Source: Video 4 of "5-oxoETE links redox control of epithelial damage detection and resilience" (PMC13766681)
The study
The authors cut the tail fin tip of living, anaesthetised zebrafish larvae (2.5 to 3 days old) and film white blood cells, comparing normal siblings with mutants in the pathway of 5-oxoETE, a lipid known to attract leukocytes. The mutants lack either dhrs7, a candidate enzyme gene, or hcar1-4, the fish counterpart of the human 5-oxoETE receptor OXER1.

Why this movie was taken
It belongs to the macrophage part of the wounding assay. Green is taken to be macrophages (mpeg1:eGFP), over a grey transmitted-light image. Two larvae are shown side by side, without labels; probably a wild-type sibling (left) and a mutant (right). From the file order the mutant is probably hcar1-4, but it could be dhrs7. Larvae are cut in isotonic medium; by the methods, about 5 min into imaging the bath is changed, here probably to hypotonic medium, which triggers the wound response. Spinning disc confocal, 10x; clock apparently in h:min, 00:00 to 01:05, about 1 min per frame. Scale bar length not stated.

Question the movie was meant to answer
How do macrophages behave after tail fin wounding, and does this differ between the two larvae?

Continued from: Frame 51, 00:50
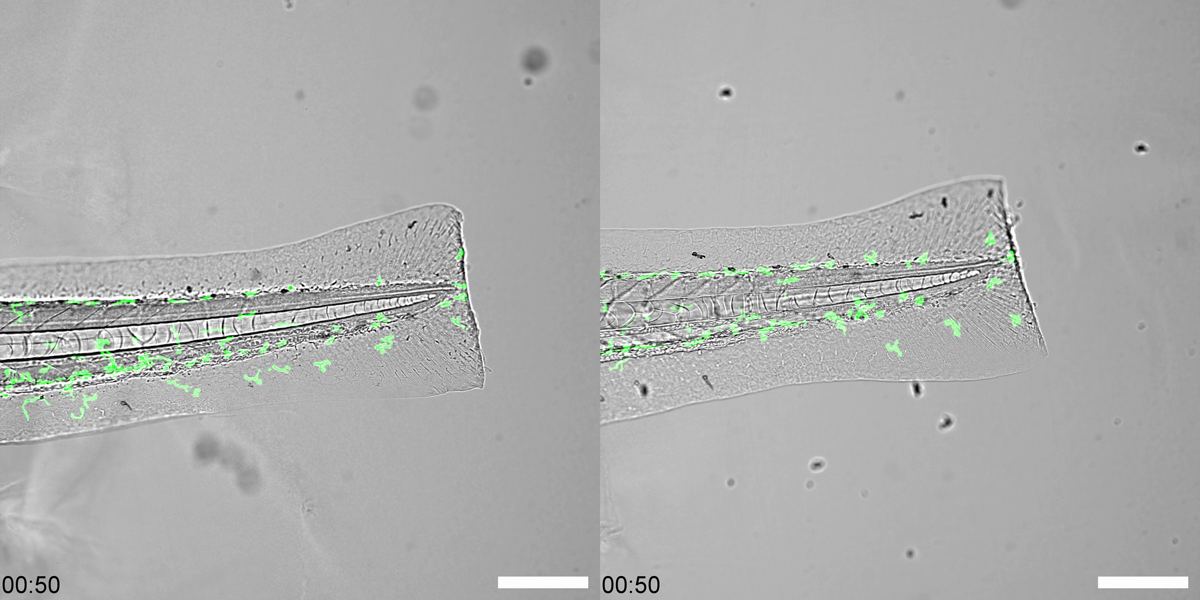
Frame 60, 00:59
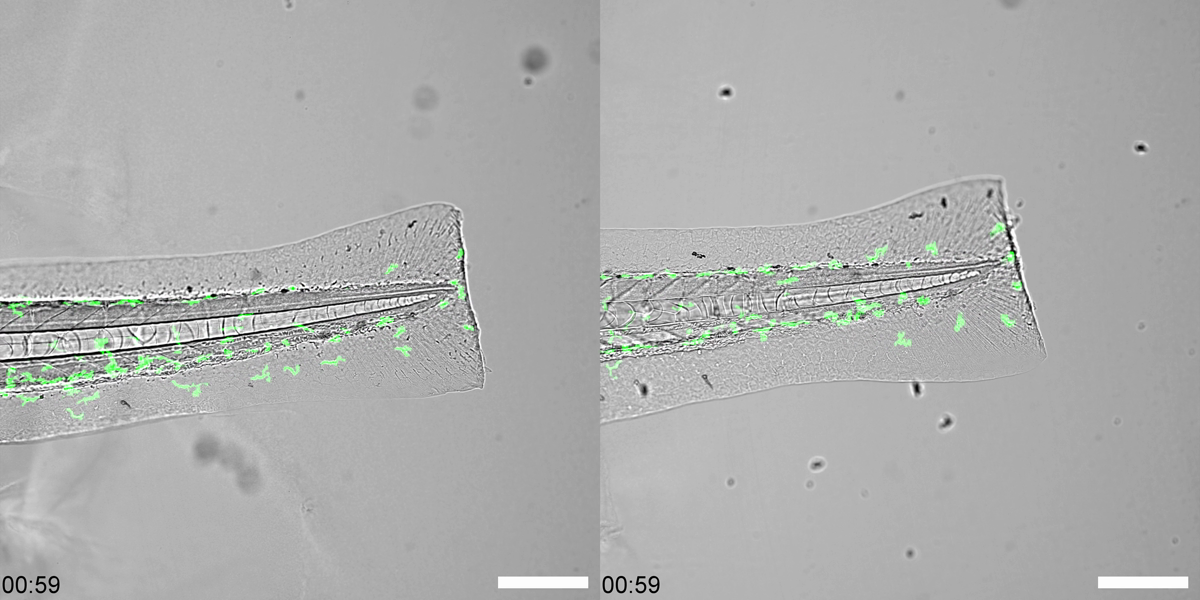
Macrophages in both larvae are still gathering slowly at the wound about 54 min after the probable switch, and each cut gains one cell that started well away from it. In the probable mutant, the cell ventral to the notochord tip compacts, crosses its remaining gap mostly after 00:54 and stops against the cut. The cell dorsal to the tip stretches and crawls obliquely outward and tailward, nearly halving its gap, while the dorsal and ventral fin-fold cells behind it advance modestly. The margin barely moves, so this is crawling.

The mutant's distal ventral cell instead draws back slightly after extending briefly. This supports weak or conflicting guidance close to the wound, rather than simple capture there.

In the probable wild type, the ventral cell that had neared the cut also meets it, while the one above the notochord tip loosens its contact a little. Several ventral fin-fold macrophages move steadily tailward, and a dorsal cell leaves the muscle edge obliquely toward the cut. Fin-fold traffic is perhaps more consistently tailward here, but the larger starting pool confounds that.

The two new arrivals began at similar distances from their cuts and touch them within a few minutes of each other, so this pair shows no clear 5-oxoETE requirement for macrophage recruitment.

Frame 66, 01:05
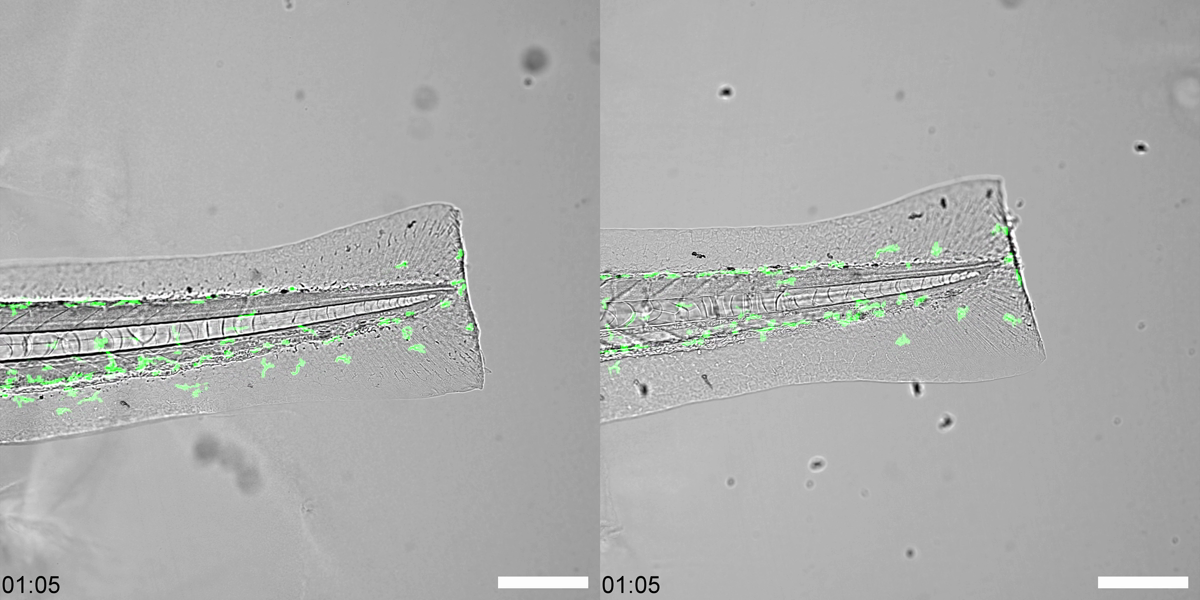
Macrophages in both larvae keep trickling toward the wound an hour after the probable switch, with no surge. In the probable wild type, five ventral fin-fold cells and the trailing dorsal one each creep tailward while the tissue stays put. Such shared direction suggests a weak cue reaching well back from the cut, although the most proximal ventral cells wander without clear direction. The cells already at the margin stay there, four in all.

In the probable mutant, a third cell reaches the cut at about 01:01, when the macrophage dorsal to the notochord tip plants its leading end against it, and the recent arrival below the tip flattens along the wound edge. The two trailing dorsal cells also advance. The distal ventral cell reverses its retreat and stretches toward the cut, but only regains the position it held at 00:50, so it is stalled rather than captured. The nearer of the two cells behind it gains ground about as fast as the wild-type cells, while the farther one only changes shape.

Mutant macrophages can thus still move, orient and settle at the wound. If 5-oxoETE matters here, it may make distant migration more consistent, but one unlabelled pair with unequal starting pools cannot show that; neutrophils could depend on it more.

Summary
Wounding a fin in isotonic medium delays the osmotic cue. In other work, hypotonic water then swells cells, activates cPLA2 and drives lipid attractant production [PMC11661168]. Macrophages largely kept to their ventral and dorsal niches until 00:05, when the bath was probably exchanged.

The tissue answered first. Both tails extended from about 00:05 to 00:19, and the wound edges thickened from 00:10, probably through epidermal contraction. Macrophages were carried outward with the tissue.

Active approach was first visible at 00:14 in a wild-type cell beside the notochord tip, which touched the cut by about 00:20, some 15 min after the probable switch. The mutant's tip cell touched from about 00:30. By 00:41 more macrophages had entered the fin folds, often moving outward before tailward, and three wild-type cells and one mutant cell lay at the cut. From about 00:57 cells that had started well away from the cuts arrived in the mutant, and one more in the wild type, while others crept closer, paused or turned back. Most proximal macrophages never left their niches, so the response was a slow trickle from nearby pools. Neither larva formed a dense cluster.

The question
Partly answered. Macrophages respond late and sparsely: 00:07 shows tissue movement without recruitment, 00:23 the first contact, and 00:41 and 01:05 niche exit and settling at the cut. At 01:05 four wild-type and three mutant cells touch the cut, with one more close by in each. The wild type began with three cells beside the cut and the mutant with one, and two of the arrivals in each larva came from similar, greater distances. Those arrivals were earlier in the wild type for one cell and nearly simultaneous for the other. The probable wild type has more fin-fold cells moving tailward, but it began with nearly twice as many macrophages. If the second larva is the mutant, its cells can mobilise, orient and reach the wound, so the missing gene is not strictly required. The left-right order fits the study's neutrophil movie labelled wild type then dhrs7 mutant, but this pair carries no label. In the study's other macrophage movie, also unlabelled, about four cells line the cut of the left larva at 01:05 and none clearly reaches that of the right one. A moderate effect therefore cannot be excluded from the one pair here.

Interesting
1. Both tails lengthen until about 00:19, then the distal fin draws back, giving up roughly a quarter to a third of its advance, while the most proximal trunk in view does not shorten until later. The retreat is deeper in the probable mutant and reaches its notochord tip. Notochord swelling followed by wound contraction or volume recovery could explain this. The movement is clear; its cause is uncertain and the difference may be individual variation. Track landmarks in isotonic and hypotonic baths, with actomyosin inhibited or notochord vacuoles disrupted.

2. Macrophages often enter the fin fold sideways, and some mutant excursions reverse. Increased motility may be separable from guidance, with one signal loosening cells and another steering them. I am moderately confident. Compare speed and directional bias with distance from the cut in uncut, isotonic and genotyped larvae.

3. Arrivals concentrate around the notochord level in both larvae, leaving the far ventral margin empty. Damaged axial tissue could emit a stronger cue, or this may simply be the shortest route from the resident pools. I favour the route explanation, because in the other macrophage movie cells also settle at the ventral wound corner. Compare cuts that spare or injure the notochord, and wounds confined to the ventral fin.

